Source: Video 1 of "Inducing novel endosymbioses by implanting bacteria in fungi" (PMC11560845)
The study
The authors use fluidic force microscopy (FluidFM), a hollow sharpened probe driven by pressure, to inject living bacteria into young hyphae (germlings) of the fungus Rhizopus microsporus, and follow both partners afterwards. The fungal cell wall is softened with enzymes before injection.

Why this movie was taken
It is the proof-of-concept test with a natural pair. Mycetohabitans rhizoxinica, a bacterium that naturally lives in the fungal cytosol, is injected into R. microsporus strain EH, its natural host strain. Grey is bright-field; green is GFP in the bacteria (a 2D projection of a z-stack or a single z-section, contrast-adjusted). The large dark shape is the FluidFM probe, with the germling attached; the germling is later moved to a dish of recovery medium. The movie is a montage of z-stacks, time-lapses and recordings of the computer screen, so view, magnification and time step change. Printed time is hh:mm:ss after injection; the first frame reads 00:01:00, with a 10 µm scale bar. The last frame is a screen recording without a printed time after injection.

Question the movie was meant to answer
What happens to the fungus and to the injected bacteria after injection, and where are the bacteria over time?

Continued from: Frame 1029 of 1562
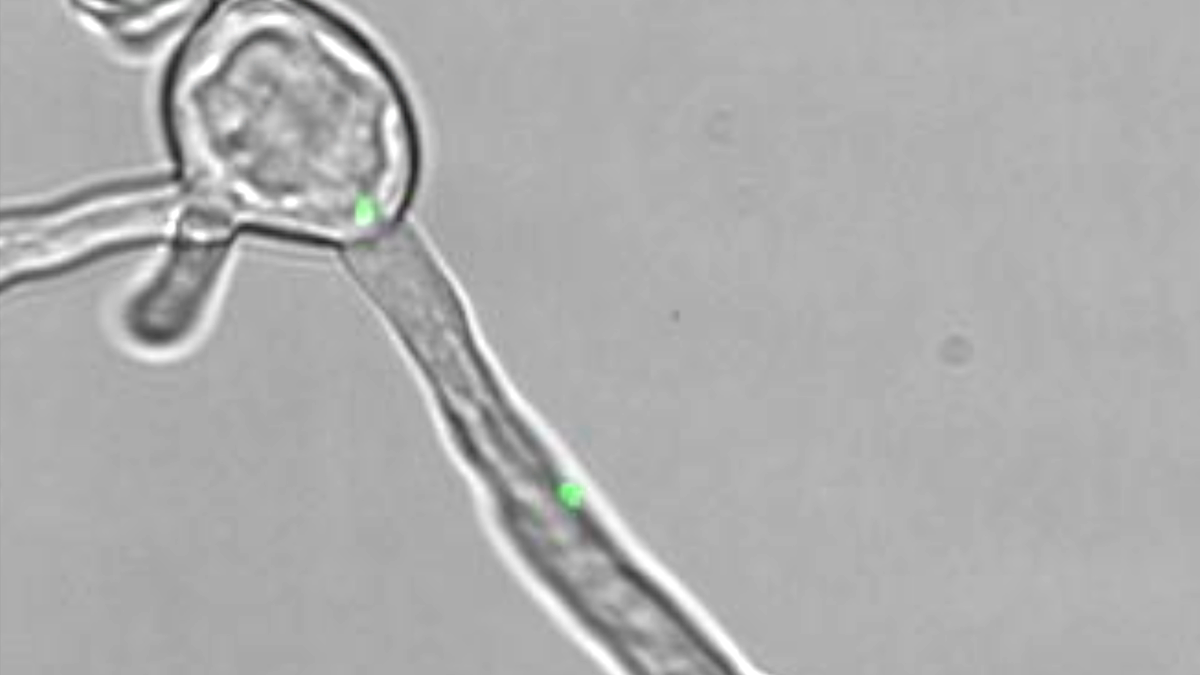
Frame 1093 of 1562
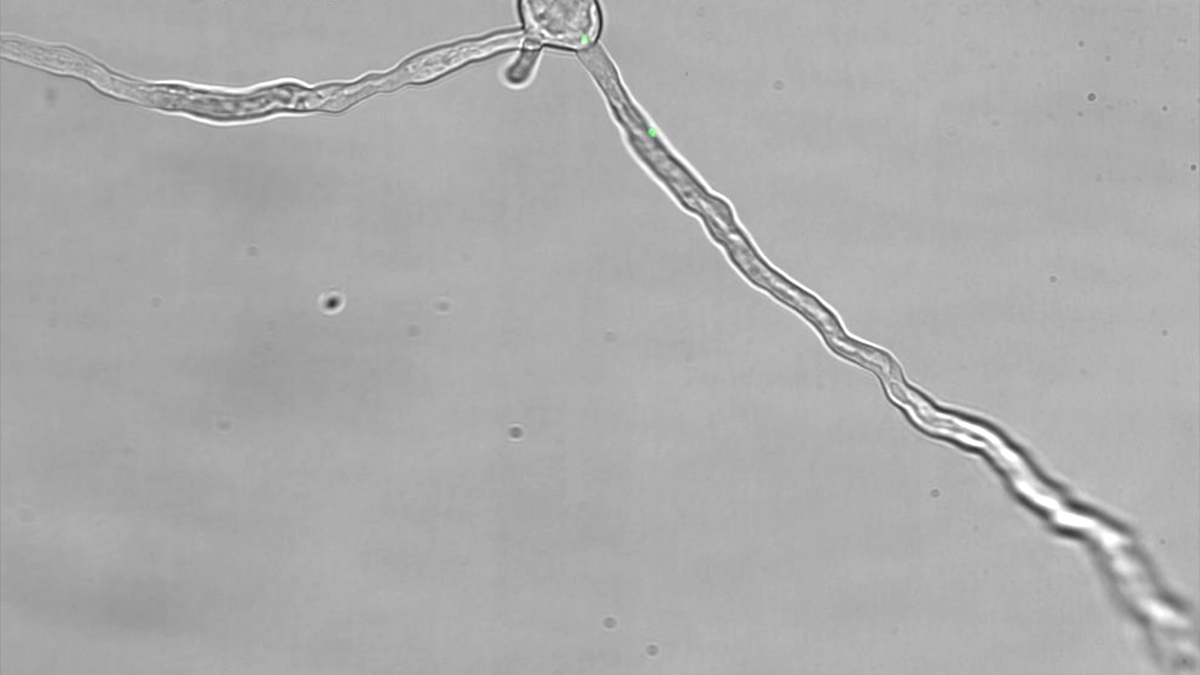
The fungus and its bacteria do not visibly change here; the view simply widens at the same moment, 9:35, with both GFP spots and the arrested stub where they were. What it adds is how far growth has outrun the bacteria. The broad hypha is at least ten swollen-end diameters long, its tip still out of view, yet the leading spot lies only about 30 µm in, about the first eighth of the visible length. Tip extension needs vesicles delivered continuously, whereas these bacteria stayed in the swollen end for five hours after the hypha emerged, moving back and forth past its mouth. Streaming toward the tip was therefore not enough to sweep them in. The far stretch is out of focus and could hide others.

The second hypha shows no GFP and alternates dense and pale stretches, probably cytoplasm-rich and vacuolated segments, so in the visible part both bacteria are in one of the two long hyphae.

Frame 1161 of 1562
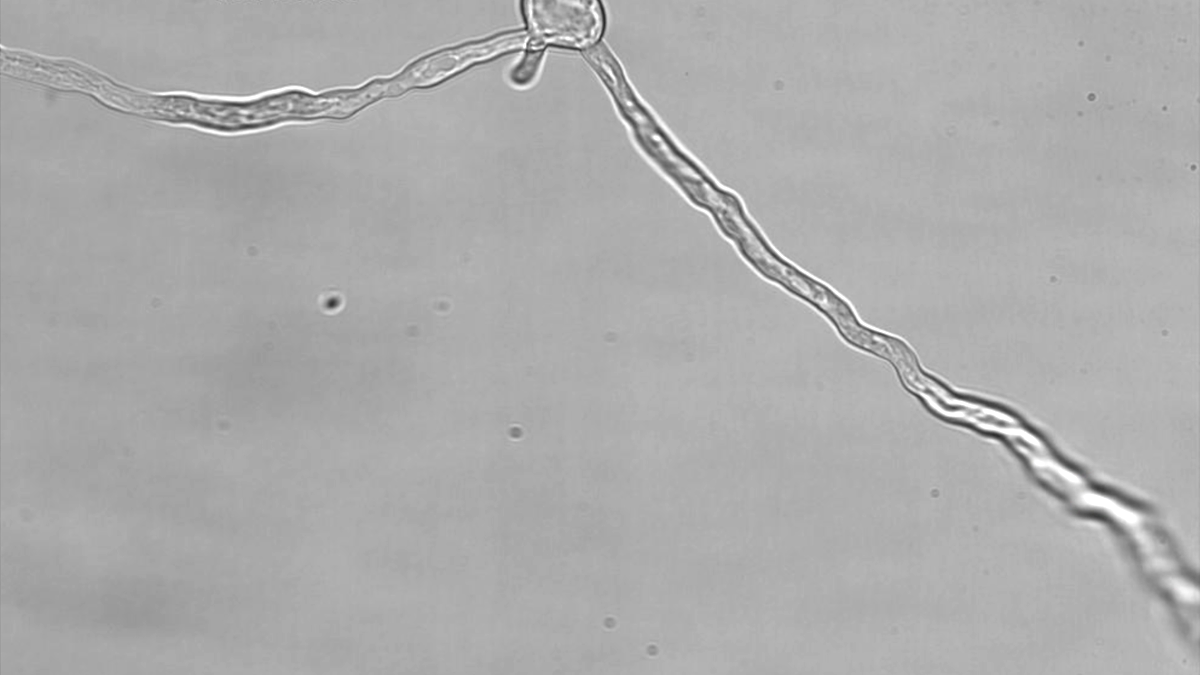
The fungus now carries both visible GFP-labelled bacteria, or small clusters, far down the growing hypha. In the ten minutes to 9:45 the leader advances about 70 µm, to about 95 µm from the mouth, while the follower moves only about 4 µm. The follower is about 15 µm in at 9:55, when the leader is not seen. At 10:05 two spots reappear, roughly 180 and 220 µm from the mouth, so if they are the same pair the follower has covered some 165 µm in ten minutes. By 10:15, the current frame, neither is visible, probably through onward travel or blur in the distal stretch; it is not evidence of death.

Sixteen µm/min is about six times the tip's earlier growth rate, so growth-driven flow alone does not easily explain it. Companion recordings from this study show the same bacteria in the same host moving both ways, at up to about 1 µm/s and faster than the bulk flow, and moving much less when dynein is inhibited. Motors hauling bacteria along microtubules, with flow added, are therefore a better guess than flow alone; the pause and sudden run fit intermittent attachment. Rearranging pale, vacuole-like bodies show that the contents move too. Two spots entered and two are last seen, so no further increase is visible.

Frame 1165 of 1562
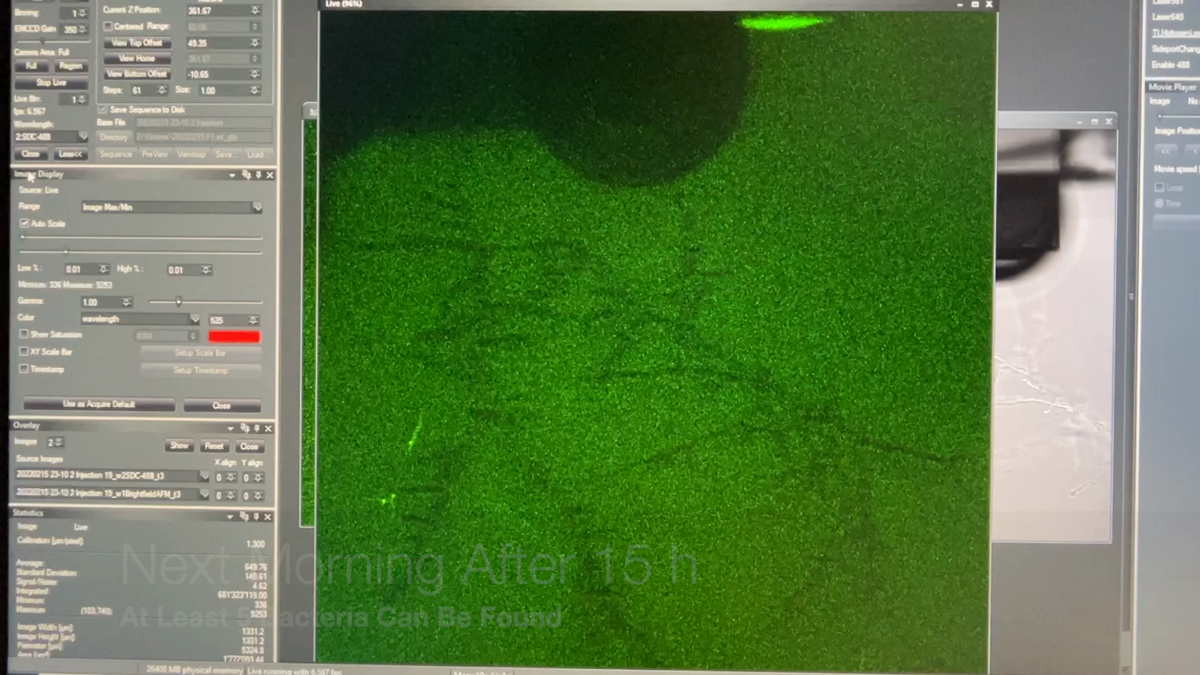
By about 15 hours, according to the caption, the fungus has grown from a germling into a branching mycelium. Its hyphae now cross much of a field that the software gives as 1.3 mm wide, and they show as dark threads against amplified background. Sustained growth on this scale means the injected fungus has restored turgor, secretion and metabolism, not merely survived.

GFP signal lies at two sites among these threads, probably about half a millimetre from the injected body: a short streak and a clustered group. That favours onward travel over death as the reason signal left the close-up earlier, though these need not be the same bacteria. A tip growing at the 2.6 µm/min measured earlier, or bacteria moving at the speeds just seen, would cover that distance well within 15 hours. The streak is tens of µm long, so probably several bacteria lined up in a hypha, one blurred while moving, or one lying on a faintly glowing hypha.

The caption counts at least five bacteria. Since many were delivered initially, this shows persistence and spread but not division. A bright patch at the field edge, beside the dark probe holder, cannot be assigned to the fungus.

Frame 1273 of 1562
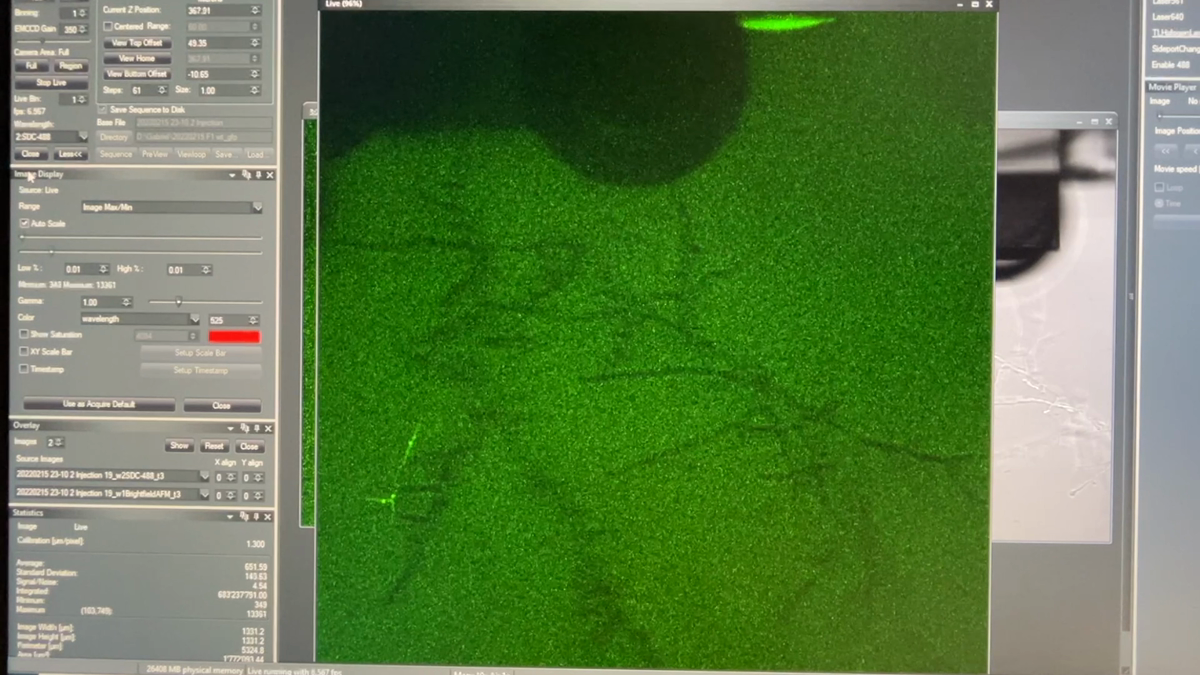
The fungus holds its labelled bacteria in the same two places, roughly 0.1 mm apart, so this short live stretch shows no transport between them. The microscopist refocuses by about 6 µm, and both the threads and the GFP sharpen, so the brighter signal is not evidence of division or new GFP. The streak resolves into one compact spot on a dimmer line some 70-80 µm long that keeps its place, making the motion blur I offered earlier unlikely. The spot is probably a bacterium or tight cluster; the line could be further bacteria out of focus, GFP released into the cytosol, or autofluorescence of the hypha.

The other group resolves into two compact spots where faint arms meet at an angle, which would fit bacteria at a hyphal branch point, where the tube divides and cells could lodge. This is a guess, because the tube around them is not resolved. At least three compact signals are therefore seen here. That they stay compact rather than filling the hypha favours intact bacteria over GFP released by lysis, but does not prove they are alive.

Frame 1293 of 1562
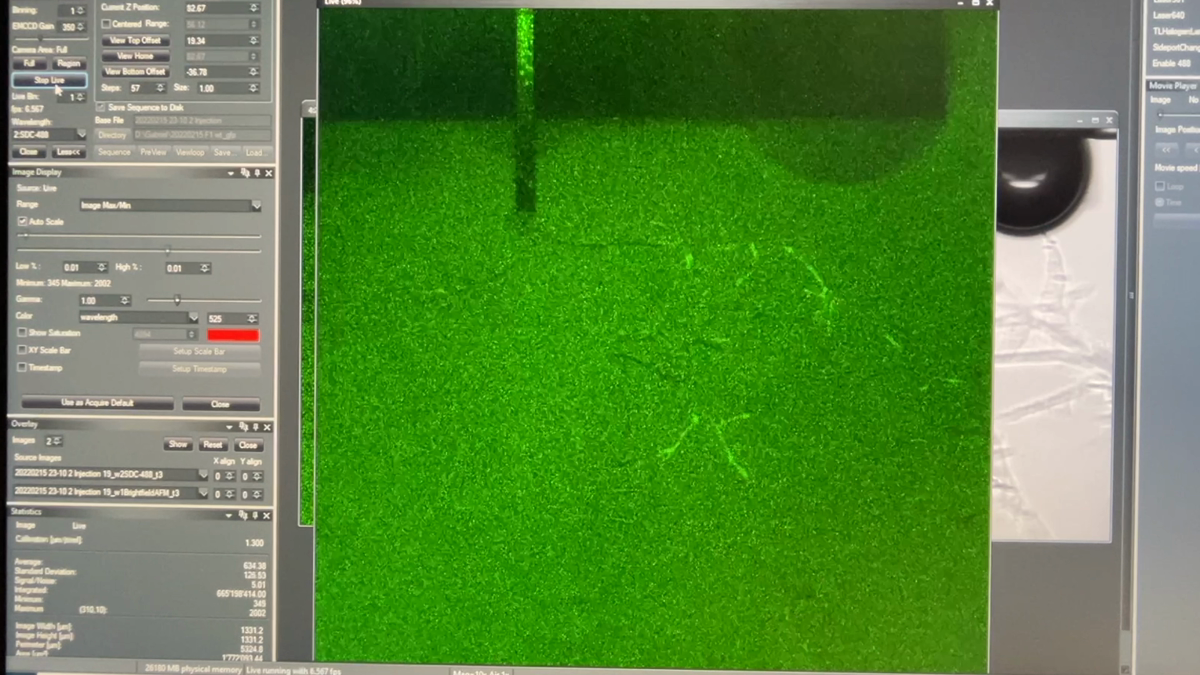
The fungus now shows GFP along branching stretches of its mycelium, at seven or eight sites spread over roughly 0.6 mm, rather than at two. The microscopist first checks the hyphae in bright-field, where they form a repeatedly forking network with short side branches and no visible change. Both earlier GFP groups fall on one thin hypha of this network, the second where short branches leave it, so those signals belong to the fungus and the branch-point reading holds. The view then moves to another field and focus about 0.3 mm away in depth; the added sites are therefore newly found, not seen to arise.

Several signals are Y- or V-shaped and up to about 0.1-0.2 mm long, as expected if bacteria occupy the shared cytosol of forking hyphae. Lines this long would need many bacteria, which hints at division after injection. However, the display is rescaled to a much lower maximum, and no compact bright spots stand out on these lines, so autofluorescence of dense hyphal tips is at least as likely. The signals hold their positions, so rapid transport is not evident.

The narrow probe arm also carries GFP, supporting my earlier reading that some bacteria remained uninjected in its channel.

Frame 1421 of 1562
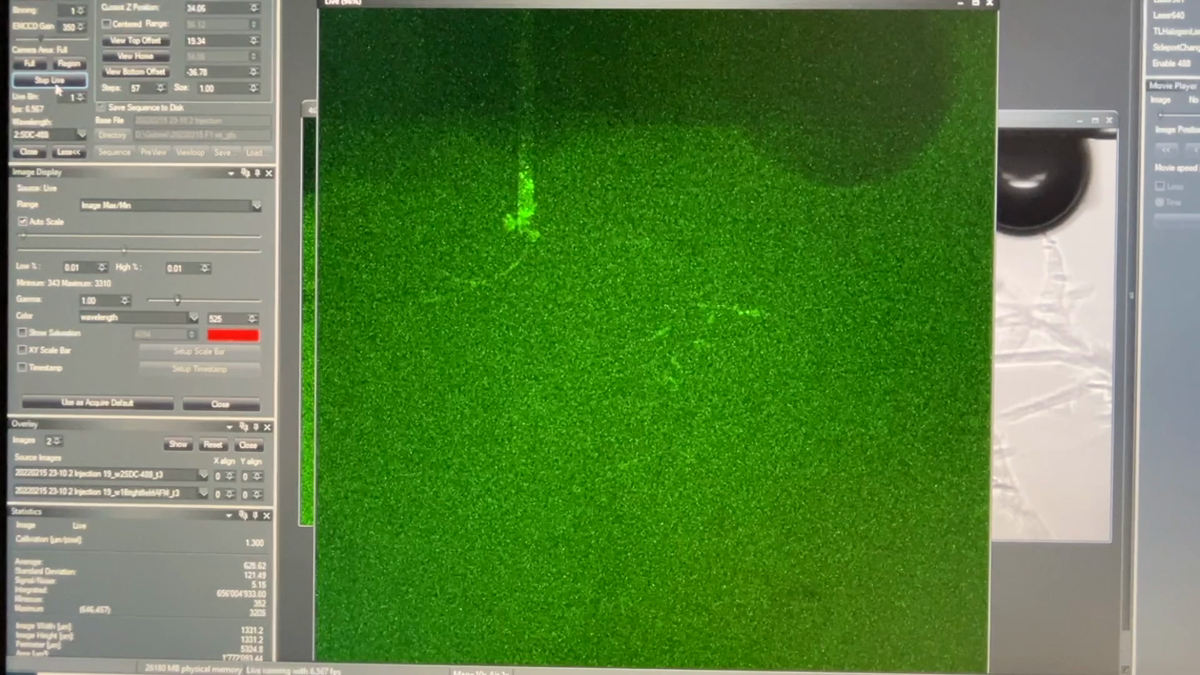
The fungus links its injected body to the new mycelium through at least one fluorescent hypha, giving bacteria a plausible route outward. As the microscopist lowers the focus by about 19 µm, stretches of the forking network appear and fade at different depths. A lobed bright clump then sharpens at the probe tip, and from it a thin hypha curves away for roughly 0.2 mm and forks. The sites I counted last time were therefore partial slices of a three-dimensional network, and these changes show neither bacterial transport nor growth.

The lobes project beyond the probe, about where the stunted branch cluster lay, so some signal there probably belongs to the fungus, although bacteria outside it remain possible. The distant hyphae look faint and rather even, unlike the bright, grainy clump. That fits sparse bacteria blurred at this magnification, but also hyphal autofluorescence, which weakens my hint that line length implies many bacteria and division.

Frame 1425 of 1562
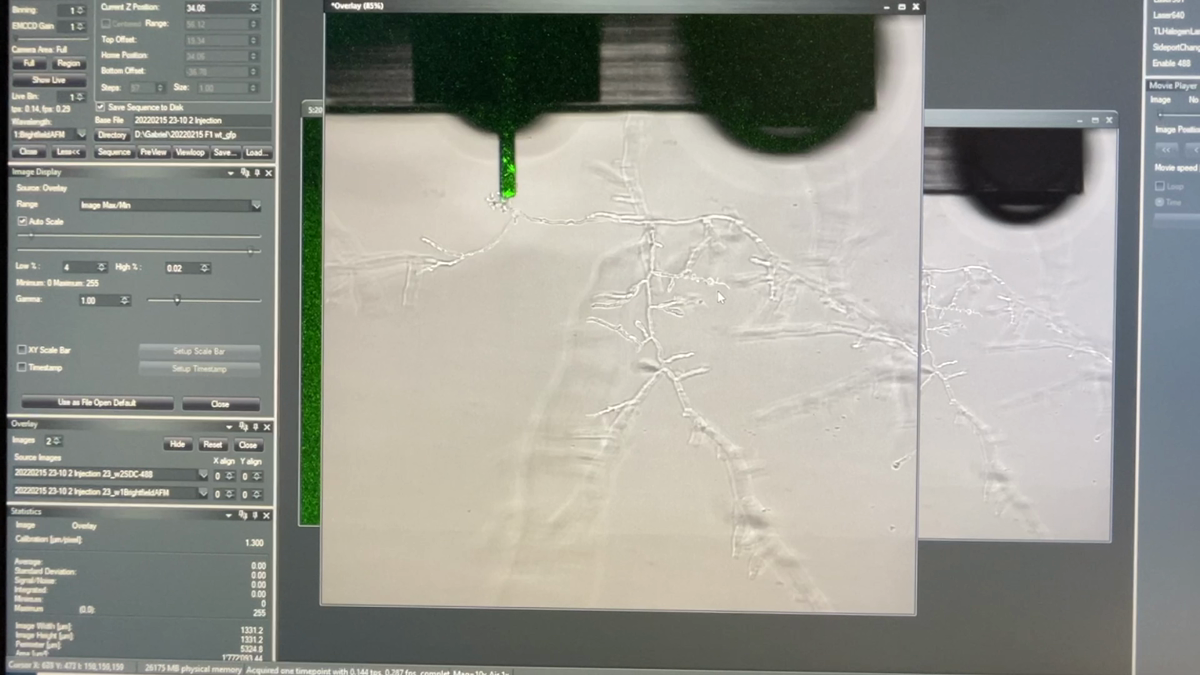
The fungus has built its mycelium outward from the injected body, and the overlay lets the GFP be matched to real hyphae. Two thin hyphae leave the probe tip: one curves away and forks, while the other reaches, after about 0.3 mm, a junction from which branches spread to over 1 mm from the probe. The fluorescent stretches of the previous live view coincide with the forked hypha and with short side branches of this network, so they are fungal structures or their contents, not loose bacteria.

One matching branch, roughly 0.1 mm long, is a chain of rounded swellings. Related fungi make such chains under stress or as chlamydospores, so its signal could be trapped bacteria or autofluorescence of altered cytoplasm or wall.

In the overlay, GFP shows only in the probe channel and at its tip. Because faint hyphal signal was visible just before, its absence probably reflects display scaling, not bacterial loss. No growth is visible in this interval.

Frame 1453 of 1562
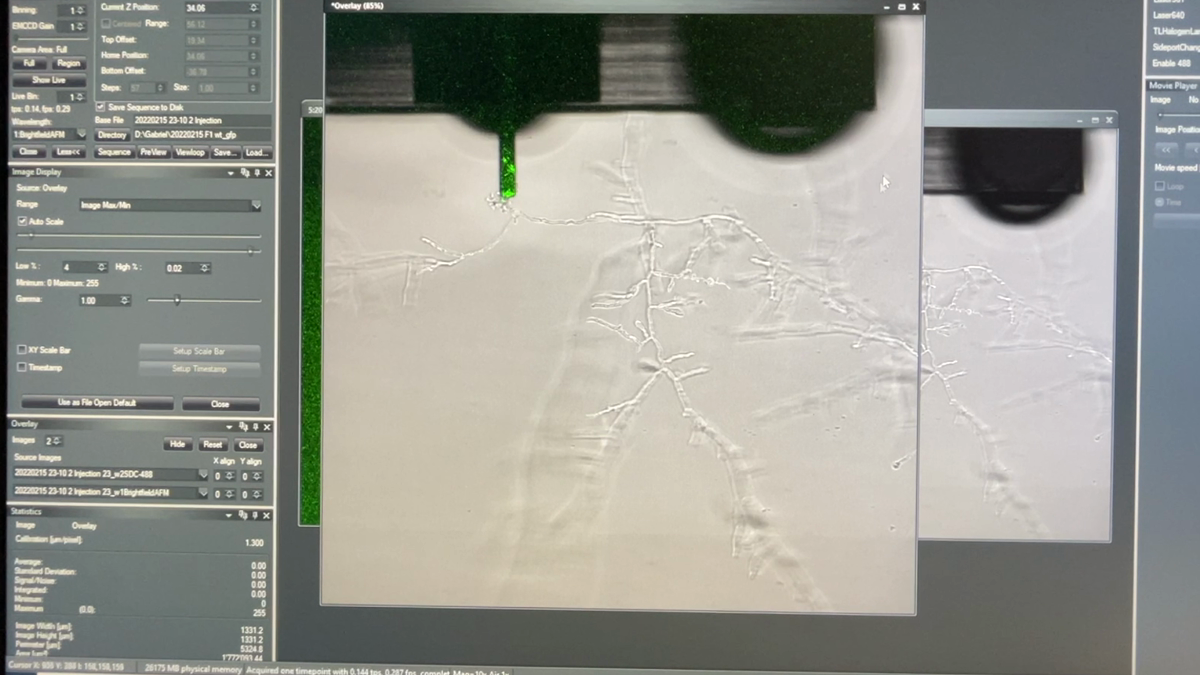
The fungus and its bacteria show no change here, because the overlay is a single acquired timepoint left on the screen: every branch, the chain of swellings and the GFP at the probe tip stay identical. My earlier remark that no growth was visible therefore says nothing about whether the mycelium is growing. Even live, a tip extending at the 2.6 µm/min measured earlier would need about half a minute to cross one 1.3 µm pixel, so a brief recording at this scale could hardly show it.

The still image does record the result of past growth: long main hyphae carrying many short side branches, some ending after only tens of µm. That probably reflects a few leading tips receiving most of the vesicle supply. Whether the swollen chain holds living bacteria remains open, since the overlay shows no GFP there.

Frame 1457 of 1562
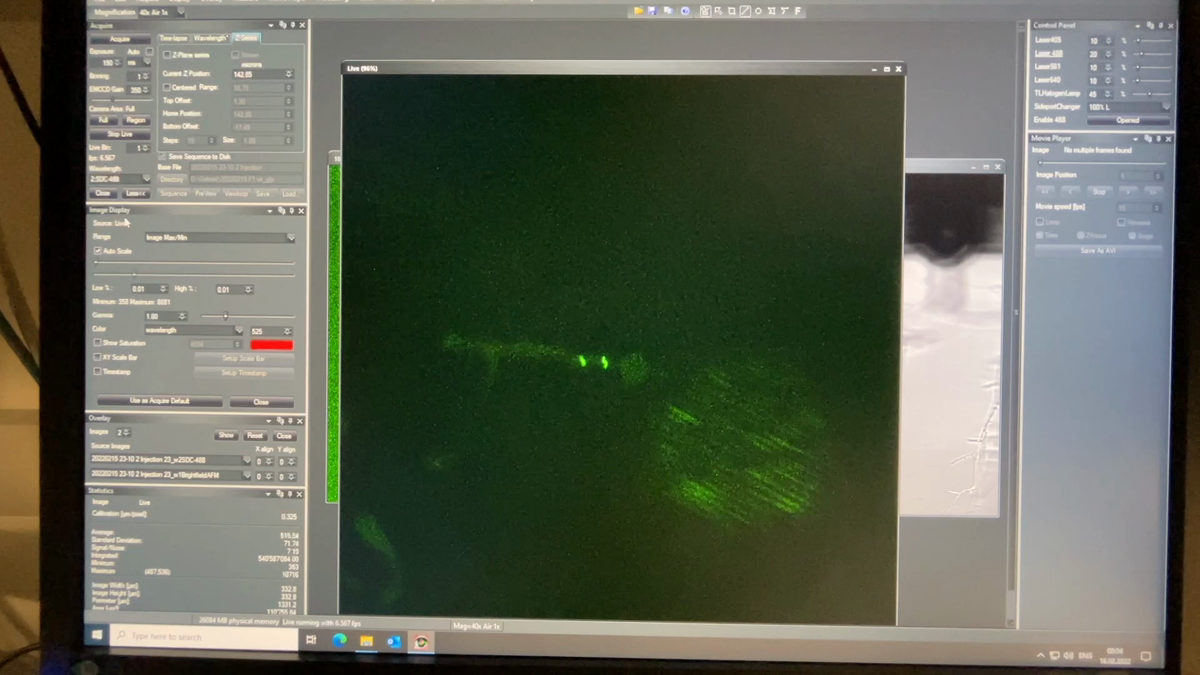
The fungus holds at least two compact GFP-labelled bacteria, or tight clusters, in line with one of its hyphae, now seen at 40x. They lie about 14 µm apart between a dim, side-branched stretch some 80 µm long and a dim rounded body about 15 µm wide, perhaps a swelling or a hyphal end out of focus. The spots hold still while this view lasts, so rapid transport is not seen. Division followed by separation could produce such a pair, but so could transport bringing two bacteria together.

The contrast between sharp spots and faint, grainy hypha favours autofluorescence for most of the diffuse hyphal glow, although blurred bacteria or GFP leaked from lysed cells could contribute. My earlier hint that long fluorescent lines mean many bacteria now looks weaker still: this hypha seems sparsely occupied. The large streaked disc nearby is probably defocused light from another depth, and cannot be counted as fungal contents.

